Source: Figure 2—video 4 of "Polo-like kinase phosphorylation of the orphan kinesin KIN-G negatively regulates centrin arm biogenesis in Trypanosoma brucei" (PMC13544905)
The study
The authors ask whether TbPLK acts on KIN-G, a plus end-directed microtubule motor, and whether this changes what KIN-G does. They use purified proteins in vitro as well as trypanosome cells.

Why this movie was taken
It is an in vitro microtubule-binding and -gliding assay, with no cells. Purified recombinant KIN-G (4 µM) was settled on a glass coverslip in a flow chamber. Rhodamine-labelled microtubules (red), polymerised from porcine brain tubulin and stabilised with Taxol, were added and left for 5 min. Recombinant TbPLK (0.2 µM) in ATP-containing buffer was then added, and imaging began after 2 min. Only microtubules are labelled; KIN-G and TbPLK are not visible. Some microtubules may stick to the glass nonspecifically. Single panel, confocal microscope, one image every 5 s; the printed clock (min:s) runs from 02:00 to 12:00. The caption gives a 10 µm scale bar, but none is evident in the first and last frames.

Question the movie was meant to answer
What do microtubules already on a KIN-G-coated surface do over time once TbPLK is present?

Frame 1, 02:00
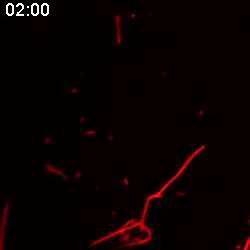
This is a motor-driven system stripped to a few purified parts: KIN-G on glass, microtubules lying on it, ATP as fuel and the kinase TbPLK. A kinesin fixed by its body leaves its motor heads free to bind the lattice and step. Because KIN-G steps toward plus ends, a working layer should push each microtubule along with its minus end leading. Taxol keeps the polymer from growing or shrinking much, so a filament that shifts, shortens or vanishes would more likely be gliding, breaking or detaching. TbPLK could phosphorylate KIN-G and alter its grip, its stepping, both or neither; a lost grip would release microtubules, whereas lost stepping alone would leave them bound but still.

Two minutes after TbPLK and ATP were added, microtubules are still held at the surface: one long, bright assembly, a few shorter rods and many small fragments. Microtubules are stiff, so the long assembly's sharp kinks and hooked, branching end suggest several filaments overlapping or bundled, or one pinned at several points. KIN-G probably supplies many of these attachments, but nonspecific sticking would look the same. One frame cannot show gliding, and without labelled ends polarity is unknown. The kinase has already had two minutes to act, so this is not an untreated baseline.

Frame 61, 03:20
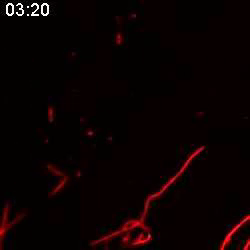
KIN-G is already gliding newly arrived microtubules, while those attached at the start mostly stay put. A short rod enters by 02:55 and advances by about its own length or more every 5 s until 03:20. From 03:05 a second rod moves in equal steps on another heading, until it meets a resident microtubule and forms a V at 03:20. Regular steps on unlike headings fit motor transport rather than flow or diffusion. A long curved filament also feeds in along its own arc at the edge from 03:10. KIN-G can therefore bind and step with TbPLK present.

The long assembly keeps its free tip and most of its path for 80 s, so it shows no net gliding; only its hooked end rearranges slightly. Opposing motors on overlapping filaments, inactive KIN-G or nonspecific sticking could each hold it.

The upper rod develops a gap by 02:25, then its outer piece fades almost completely while the inner piece remains in place. This is loss without transport: probably lattice breakage followed by detachment or depolymerisation, perhaps helped by light damage. Several small fragments also disappear.

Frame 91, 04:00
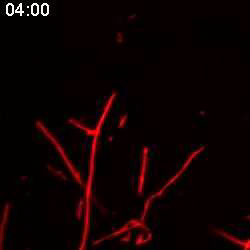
KIN-G is now driving long microtubules as well as short rods. A long microtubule enters at 03:30 and its leading tip advances at a nearly constant rate until 04:00, with the rest following along its path. The lower arm of the V slides off its stationary partner, nearly stalls around 03:50, then moves on and turns. The other short rod travels the opposite way until it reaches the same resident, and the curved filament leaves along its own arc. Such different headings argue against bulk flow; each filament probably follows its own polarity, minus end leading because KIN-G is plus end-directed (PMC11633155). A diagonal filament with a blurred tail appears by 03:55, probably landing from solution.

A rod passes the assembly's hooked end from 03:40 and glides clear by 04:00, yet the assembly stays anchored and dims by about a fifth. Stuck microtubules in the companion movie with kinase-dead TbPLK hold their brightness, so lattice loss is likelier here than bleaching alone. Mobile and stuck filaments share one surface, perhaps reflecting uneven motor activity or nonspecific sticking. KIN-G also glides microtubules in the companion movie without kinase, so gliding itself is not a sign of TbPLK action.

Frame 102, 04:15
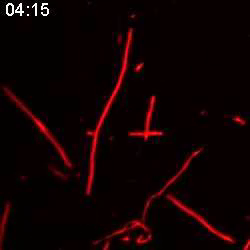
Many KIN-G motors are now carrying microtubules in parallel, and the motion is true transport. The long filament's front and rear advance by nearly equal steps along the same curved path, so it keeps its length rather than growing at one end. Another long filament, a short rod and a tiny fragment cover broadly similar distances on different headings. A speed that depends little on length is typical of kinesin gliding, where stepping rate sets the pace. The fragment swivels as it goes, probably because very few motors hold it.

A second rod straightens, passes across the long microtubule and then crosses the other rod without stalling, so filaments are not serious obstacles to each other. The diagonal filament's visible front pauses until 04:10 while its rear advances, then reappears farther on; its tip probably lifted out of focus and was recaptured. The anchored assembly still does not move, despite active KIN-G nearby, which favours local pinning or sticking over general motor failure.

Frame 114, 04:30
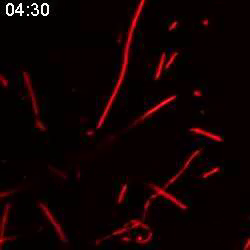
KIN-G is now not only carrying microtubules but bending and breaking some of them. The rod that had crossed its neighbour kinks at 04:20 and is two pieces by 04:25. Their summed length roughly matches the parent, so this is a clean break with little loss of polymer. Both pieces keep the parent's heading, as expected if each inherits its polarity. The long filament on the other side of the field develops a wavy front by 04:20 and then splits; its front piece leaves while the rear piece turns. Rear motors probably kept pushing against a snagged or slower front until the stiff lattice buckled, although light damage may have weakened it.

A new filament appears in open surface at 04:25 and glides off with a blurred, out-of-focus tail, so it was probably captured from solution. KIN-G therefore still binds and steps with TbPLK present, while the anchored assembly stays put.

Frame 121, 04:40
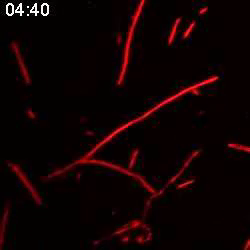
KIN-G is drawing recently landed microtubules fully onto the surface while still gliding them at a steady pace. The filament that arrived at 04:25 advances its front by nearly equal steps, and its blurred tail sharpens into a long visible body. That supports capture from solution, with motors probably engaging progressively along the lattice; the added visible length need not be polymer growth. The filament crossing the anchored assembly keeps its heading and withdraws its rear across it. Its front is out of view at 04:30, but by 04:40 a curved body about as long as before is visible, so its lifted leading part has probably settled down. It now overlaps the new filament's tail, so the faint end beyond the junction cannot be assigned.

The departing long microtubule withdraws its rear along its own path at almost the same pace. A kinked filament near the opposite edge separates into a rod and a trailing fragment, another probable break. The two earlier break pieces travel side by side, and the long filament passes a stationary speck without stalling. The anchored assembly stays in place but grows fainter and patchier; gaps point to lattice damage as well as any bleaching.

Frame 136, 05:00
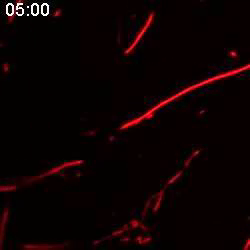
KIN-G keeps long microtubules gliding through one another in opposite directions without losing pace. The long straight filament withdraws its rear up its own path while the curved one slides the other way beneath it; by 04:50 they part, showing that the faint end beyond their junction was the long filament's rear. Opposite headings at similar speeds fit each filament following its own polarity. A nub beside the long filament also travels against it, so it is probably a separate fragment rather than a branch.

Crossings are not always harmless. A short rod reaches the long filament at 04:50 and cannot be found by 04:55; it either detached or became hidden alongside. Another rod slows on meeting the anchored assembly and swings to lie along it, probably deflected by its pinned lattice.

The assembly itself now opens into separate segments that stay on its old path, suggesting breakage or local depolymerisation with bleaching, rather than transport. Fresh filaments still glide in, so KIN-G remains active at five minutes.

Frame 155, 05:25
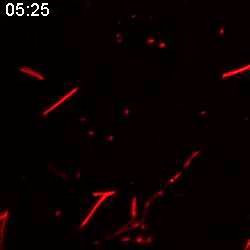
KIN-G keeps gliding microtubules of very different lengths at broadly similar, steady rates. A rod emerges from beneath the long filament's rear at 05:05, separates by 05:10 and moves off in regular steps while the long filament glides the opposite way. A broken-off tail should keep its parent's heading, so this was more likely a separate microtubule hidden alongside, perhaps the one whose end was seen as the nub, which moved the same way. It is unlikely to be the short rod lost at 04:55: that rod was heading the opposite way, and a motor-driven microtubule should not reverse unless it is turned end for end. Whether the lost rod detached or stayed hidden remains open.

Crossings still rarely stop transport: a short rod passes across a curved filament, then its front meets another rod's front by 05:25. A tiny fragment keeps pace until 05:20, then nearly stalls, perhaps because few motors hold it.

The rod deflected by the anchored assembly slides along it into the hooked end and can no longer be distinguished by 05:20. One segment noted there at 05:00 was therefore this mobile rod; the remaining, patchy lattice stays pinned.

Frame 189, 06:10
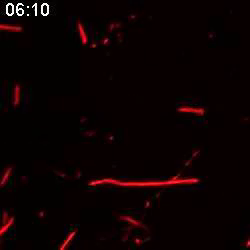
KIN-G is still delivering steady, unidirectional transport more than six minutes in, now over most of the field. One long microtubule enters by 05:35, and its front and rear then advance equally, so its length holds. It moves somewhat faster than the short rods, perhaps because more motors engage it. By 06:10 its front has crossed the anchored assembly without slowing, although its rear has a shallow bend, probably local buckling.

The rod whose front met another at 05:25 carries straight on, passing the assembly by 05:40 and leaving near 06:00. What it met held one length from 05:20 to 05:25 but is two pieces at 05:30, and their summed length roughly matches it, so it probably broke where the fronts met. One piece starts curved, straightens and glides most of the way across the surface. The other glides the opposite way, so it must have swung round during the break or been a hidden microtubule.

The rod that emerged at 05:05 glides onto the assembly's hooked end by 05:35, then stops and swings by 05:45. It stays put despite active KIN-G nearby, so it is probably stuck. The assembly is now a faint, broken line on its old path, consistent with lattice loss.

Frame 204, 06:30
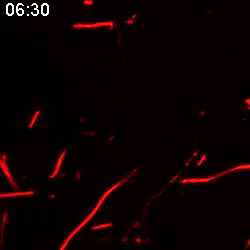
KIN-G continues to glide microtubules at a steady pace, and length now seems to matter little. A rod under half the length of the long filament keeps pace with it from 06:15 to 06:30, its front and rear advancing equally, which weakens my suggestion that longer filaments move faster because more motors engage them. Some shorter rods are slower, and one nearly stalls after 06:25, so local grip probably varies.

The long filament's rear bend straightens by 06:15. Its front fades at 06:25 while its rear keeps advancing, then reappears with a bend behind it at 06:30; probably the tip lifted and was recaptured off-axis.

The filament I called stuck at the hooked end holds until 06:20, then apparently swings and glides away by 06:30. Its attachment was thus probably reversible, although a replacement rod cannot be excluded. Long filaments still enter, so capture and stepping persist with TbPLK present, while the fading assembly remains pinned.

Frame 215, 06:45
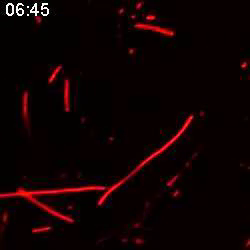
KIN-G keeps sliding microtubules across one another at nearly one pace, and a filament's path seems to be set by where its leading tip finds its next motors. A diagonal filament meets a long horizontal one as both enter; its front fades at the junction by 06:40, then is seen well beyond it at 06:45, on a shallower heading. The tip probably lifted over the obstacle, bent, and was recaptured while motors behind kept pushing. The horizontal filament advances throughout without slowing. A short rod likewise bends at 06:35 as its front takes a new heading, and its rear follows by 06:40.

The long filament's front and rear again advance together, and a short rod passes across its rear in the opposite direction. Another filament sharpens into view from 06:40, probably landing from solution. One small rod glides more slowly beside the anchored assembly, whose surviving specks stay put. Capture and stepping thus persist with TbPLK present.

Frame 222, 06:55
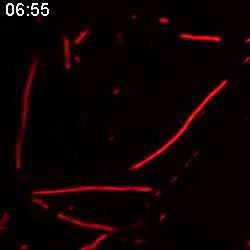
KIN-G now moves filaments of very different length at almost the same speed, as expected when the stepping rate of engaged motors sets the pace. From 06:45 to 06:55 the long diagonal filament, the horizontal filament and three short rods cover nearly equal distances per interval. The diagonal filament's rear slides off the horizontal one without delaying either, and two rods overlap at 06:50 and then part on their original headings. Two tiny pieces near the anchored assembly move more slowly, perhaps because few motors reach them.

The filament that began landing at 06:40 gains a long, faint tail by 06:50 that sharpens by 06:55. Taxol-stabilised polymer would not plausibly grow that much in seconds, so KIN-G is probably drawing the rest down from solution.

Behind the lower filament a short piece appears at 06:55. It could be a broken-off rear, but the two pieces together look longer than the filament did at 06:50, so it may be a separate microtubule previously hidden under the horizontal one.

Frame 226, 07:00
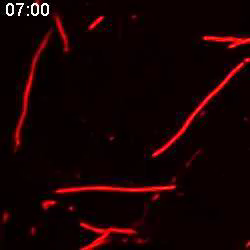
KIN-G keeps the transport steady, with long filaments and rods advancing by similar amounts in these 5 s. The horizontal filament's front and rear move equally, and its tip reaches the anchored assembly's old path without slowing; the little lattice left there offers no visible resistance. The recently landed filament now withdraws its rear while its front advances and curves. Its whole length is thus probably engaged, supporting capture from solution over polymer growth. The whole image is briefly brighter at 07:00, so sharper or stronger signal here does not show more attachment.

The short piece behind the lower filament lags and bends toward a new heading while that filament holds its length and pulls ahead. This fits a separate microtubule, but a broken-off rear with few motors could also stall and turn.

A filament entering at the edge overlaps an oppositely moving rod. The diagonal filament's front meets a small nub, probably the fragment already there, though a break cannot be excluded. Some small fragments disappear, by detaching or leaving the field.

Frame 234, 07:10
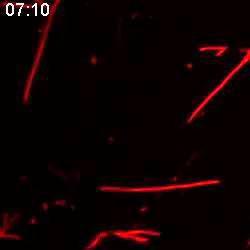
KIN-G keeps its stepping pace while small obstacles make little difference. The horizontal filament's front and rear advance equally across the old assembly site, and the diagonal filament withdraws its rear at similar speed and becomes straighter. A snagged front should have buckled it, so the nub it met was no barrier. The recently landed filament keeps following its front along its own curve as that front leaves the field, confirming that its whole length is engaged.

Where two filaments cross near the lower edge, one slides past the slower other and emerges alongside it with a bent body. The gap behind the crossing could be a break or a lifted stretch. At the opposite edge, the overlapping pair becomes a short V; buckling, breakage and a new crossing all remain possible.

A small fragment also appears by 07:05 near the departing short rod, then glides the opposite way. Probably it had been hidden beneath the rod, though fresh landing is possible.

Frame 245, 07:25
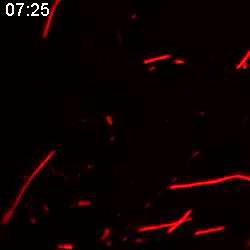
KIN-G keeps its motors in step across the surface while tangled filaments sort themselves out. The rears of the diagonal and horizontal long filaments and of the one leaving at the upper edge advance almost equally every 5 s, and a tiny fragment nearly matches them. The horizontal filament's tip turns onto a new heading by 07:20 and its body follows that bend, as expected when the leading end finds fresh motors.

The V separates into a rod and a short piece by 07:15, and both travel the same way. Their lengths resemble the two arms, which favours buckling and breakage over a crossing of opposed filaments. The lower tangle resolves into three gliding filaments; one is hooked at 07:20 and straight by 07:25, probably releasing elastic strain. A fragment left behind barely moves.

A long, blurred filament appears by 07:20, then sharpens while its front advances, probably after landing from solution. The short piece left behind by the lower filament is nearly still until 07:15, then glides off at about half the usual pace, so weak attachment or engagement can be temporary.

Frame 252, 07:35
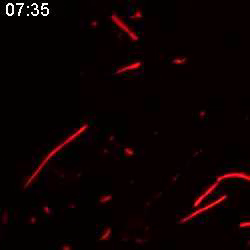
KIN-G keeps pushing microtubules of all lengths at nearly one pace, and the lower tangle now separates because each filament follows its own heading. Two of its members look like a fork at 07:30, but by 07:35 they lie apart at unchanged length, so this was overlap, not a branch. The longer one swings to a steeper heading, its rear following its front. The shorter one runs up to the departing horizontal filament's rear; together they look like one bent microtubule, but the horizontal filament's rear has simply been sliding away as steadily as before.

The filament that landed around 07:20 now advances front and rear about equally while its tip turns, so KIN-G probably grips its whole length. A tiny fragment nearly matches that speed, yet a short piece near the upper rod stays put as the rod glides away, again pointing to local differences in attachment. A fresh rod glides in from the edge, so transport persists with TbPLK present.

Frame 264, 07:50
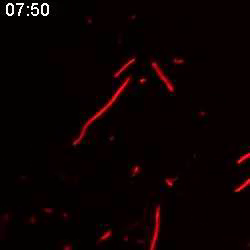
KIN-G keeps gliding attached microtubules at one steady pace, now through a local deformation. The long filament and the upper rod, about a third its length, advance by nearly equal steps, again arguing that motor stepping sets the speed. Near the long filament's rear, the lattice bows sideways at 07:45 and the trailing end follows the displaced path by 07:50, yet front and rear keep advancing. A few motors there probably let go or pulled unevenly while the rest stayed engaged.

At the lower edge, the short rod parts from the horizontal filament's rear by 07:40, confirming overlap rather than a bend. Two tiny fragments glide somewhat slower on different headings, while others stay put, consistent with few or poorly engaged motors.

A short rod beneath the upper one is reduced to specks by 07:40, probably by detachment. A similar rod beside it at 07:50 could be the same one recaptured or another emerging from underneath. A fresh filament enters at full pace, so transport persists with TbPLK.

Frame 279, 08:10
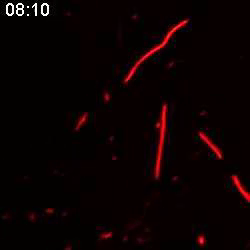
KIN-G keeps its steady pace, but uneven hold along a filament can now be seen without any loss of speed. The long filament's front and rear advance equally through 08:10; its rear bow straightens by 07:55, so that strain was elastic, and a new S-bend forms nearer its front by 08:10.

A filament climbing from the lower edge dims in its rear half at 08:05, then shows its 08:00 length again at 08:10. Its front steps regularly throughout, so the rear probably lifted out of focus and was recaptured while forward motors kept pulling. It overtakes a fragment moving at about half its speed, perhaps held by few motors.

The short rod beside the long filament glides the opposite way and looks forked at 08:00. By 08:05 it has shortened and left a small piece behind that barely moves, probably a trailing end that broke off, although a separate fragment is possible. A curved filament appears at the edge by 08:10, so the surface still gains microtubules.

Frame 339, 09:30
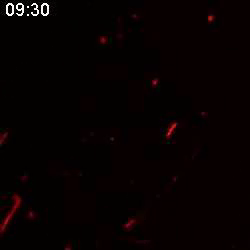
The surface is now losing microtubules faster than KIN-G replaces them, and the long filaments leave by gliding. The two longest leave by the upper edge by about 08:50. The curved filament passes an oppositely moving rod around 08:20, then crosses the field at the earlier pace and is gone by 09:00. Short rods still make full-length steps at 08:55–09:00 and at 09:10–09:15, so stepping outlasts the loss of filaments.

Few filaments follow. From 09:00 the surface holds mainly short pieces and specks; the 09:00 image is dim, but the surface is just as empty at normal brightness by 09:20. In the companion movies with KIN-G alone or with kinase-dead TbPLK, microtubules instead keep accumulating until 09:00. The loss here therefore probably reflects TbPLK kinase activity weakening KIN-G's capture, although supply in this chamber was not measured and each condition is one field.

Engagement is also uneven. A rod that glides in from the edge stops by about 08:40 and then holds its place; a small fragment glides up to it by 08:50 and is lost from view. The rod that enters at 09:10 stops at the old hooked end by 09:20. Stalled motors or sticking could explain both. A hooked filament at the opposite edge by 09:30 shows that the surface still gains microtubules.

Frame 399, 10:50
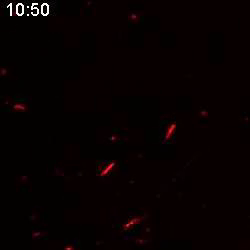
KIN-G can still step at nearly eleven minutes, so the sparse surface reflects fewer attached microtubules rather than a general stepping failure. The hooked filament straightens by 09:40, glides at a nearly constant rate and is leaving at 10:20; its hook was probably elastic bending as its tip found new motors. A shorter rod then glides in, halts between 10:20 and 10:25, and resumes by 10:30 at almost that filament's pace. It is about a third shorter afterwards and a small piece stays where it halted, so its rear probably snagged and broke off, although a separate fragment is possible.

Neighbouring filaments behave differently. A short one enters by 09:40, stops, swivels to a new angle by 10:10 and then holds, probably pivoting on very few attachments. The two rods already held at 09:30 remain still, and several specks disappear. Inactive motors or nonspecific sticking could explain the stalls; nothing in this movie ties them to TbPLK.

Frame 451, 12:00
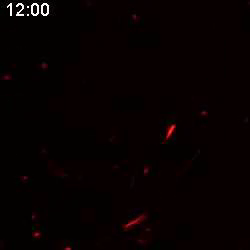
KIN-G makes its last long run and then leaves the surface with hardly any moving microtubules. The gliding rod crosses the rest of the field in nearly equal steps, keeps its length and heading, and is leaving by 11:45. Its pace is steady to the end, so these motors had not gradually slowed. A short piece that appears near the opposite edge at 11:25 also moves away at a similar pace and is gone by 11:35.

The rod passes close beside a bright rod near 11:10 that never moves, so working and non-working attachments still lie side by side. The lower filament is also held, but its outer end blurs, curves and straightens while the other end stays put, suggesting a tether at one end with a thermally waving free end. The short piece held near the opposite edge disappears by 11:05, probably by detaching.

No long filament replaces those lost by 12:00. Gliding followed by sparse binding fits TbPLK weakening KIN-G's capture of microtubules while attached motors still step. The companion movies support this: KIN-G alone and KIN-G with kinase-dead TbPLK gain microtubules up to 09:00. They end there, so depleted supply or motor ageing could still add to the emptiness this late. The bright held rod does not fade, which argues against bleaching.

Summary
KIN-G fixed to glass grips microtubules and steps along them using ATP. It is plus end-directed (PMC11633155), so each filament should glide minus end leading, though polarity was unmarked here. At 02:00 a few microtubules lay still. The long assembly never glided; it dimmed from about 04:00, broke into segments from about 05:00 and was almost gone by 07:40, probably mainly through lattice loss, because stuck filaments elsewhere did not fade this way.

Short rods were gliding from about 02:55 and long filaments from 03:30. From 04:00 to 08:10 long filaments, rods and some fragments glided on independent headings, mostly at similar, steady speeds, and usually crossed one another without stalling. Some buckled and broke, as at 04:20–04:25. Others sharpened into focus, probably landing from solution.

After 08:10 long filaments glided out of the field and few replaced them. Isolated gliders kept a steady pace until about 11:45, while neighbouring rods stayed held. By 12:00 mainly two rods and specks remained. The system thus lost attached microtubules without evident slowing of the remaining gliders.

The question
Microtubules present at 02:00 mostly stayed pinned, faded, broke or vanished. Those that arrived later largely glided, so KIN-G still bound and stepped for several minutes with TbPLK present (02:55–08:10). The area covered by microtubules peaked in the third minute of imaging (04:00–05:00) and had fallen more than tenfold by 09:00–10:00, mainly because long filaments glided out of view without replacement; some short pieces disappeared in place.

The companion movies make a TbPLK effect the likeliest cause. With KIN-G alone the covered area rose about sixfold from the first to the seventh minute of imaging, and with KIN-G pre-incubated with kinase-dead TbPLK it nearly doubled. With KIN-G pre-incubated with active TbPLK almost nothing bound at any time. The slow decline here fits kinase added late, progressively weakening KIN-G's capture of microtubules. The movie does not show phosphorylation itself, each condition is a single field, and microtubule supply in this chamber was not measured.

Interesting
1. Attachment fell while gliding pace held. The last rod moved steadily (10:30–11:45) on a nearly empty surface, at about the pace of earlier rods. Capture therefore probably fails before stepping does. Companion movies point the same way: KIN-G carrying the phosphate-mimicking T301D change bound almost no microtubules, whereas T284D filled the surface. Confidence is high for the observation and moderate for the cause. Adding fresh microtubules late, while measuring landing rate, speed and KIN-G phosphorylation, would test this.

2. Gliding filaments buckle and break. One rod kinked at 04:20 and was two similar-heading pieces at 04:25; a late rod halted at 10:25 and left a piece behind. Motors may push against a local snag, with light damage weakening the lattice. Breakage is fairly certain, the mechanism less so. Varying laser dose, motor density and oxygen scavenging would separate force from damage.

3. Working and held attachments coexist. A rod stayed still while another glided close by near 11:10, yet the rod held at the hooked end from 05:45 glided away by 06:30. Inactive KIN-G, unevenly modified KIN-G or nonspecific sticking could explain this. Stuck filaments also appear with kinase-dead TbPLK, so holding does not require kinase activity. Motor-free glass, labelled KIN-G and single-molecule imaging, plus changes in ATP, would help distinguish these.

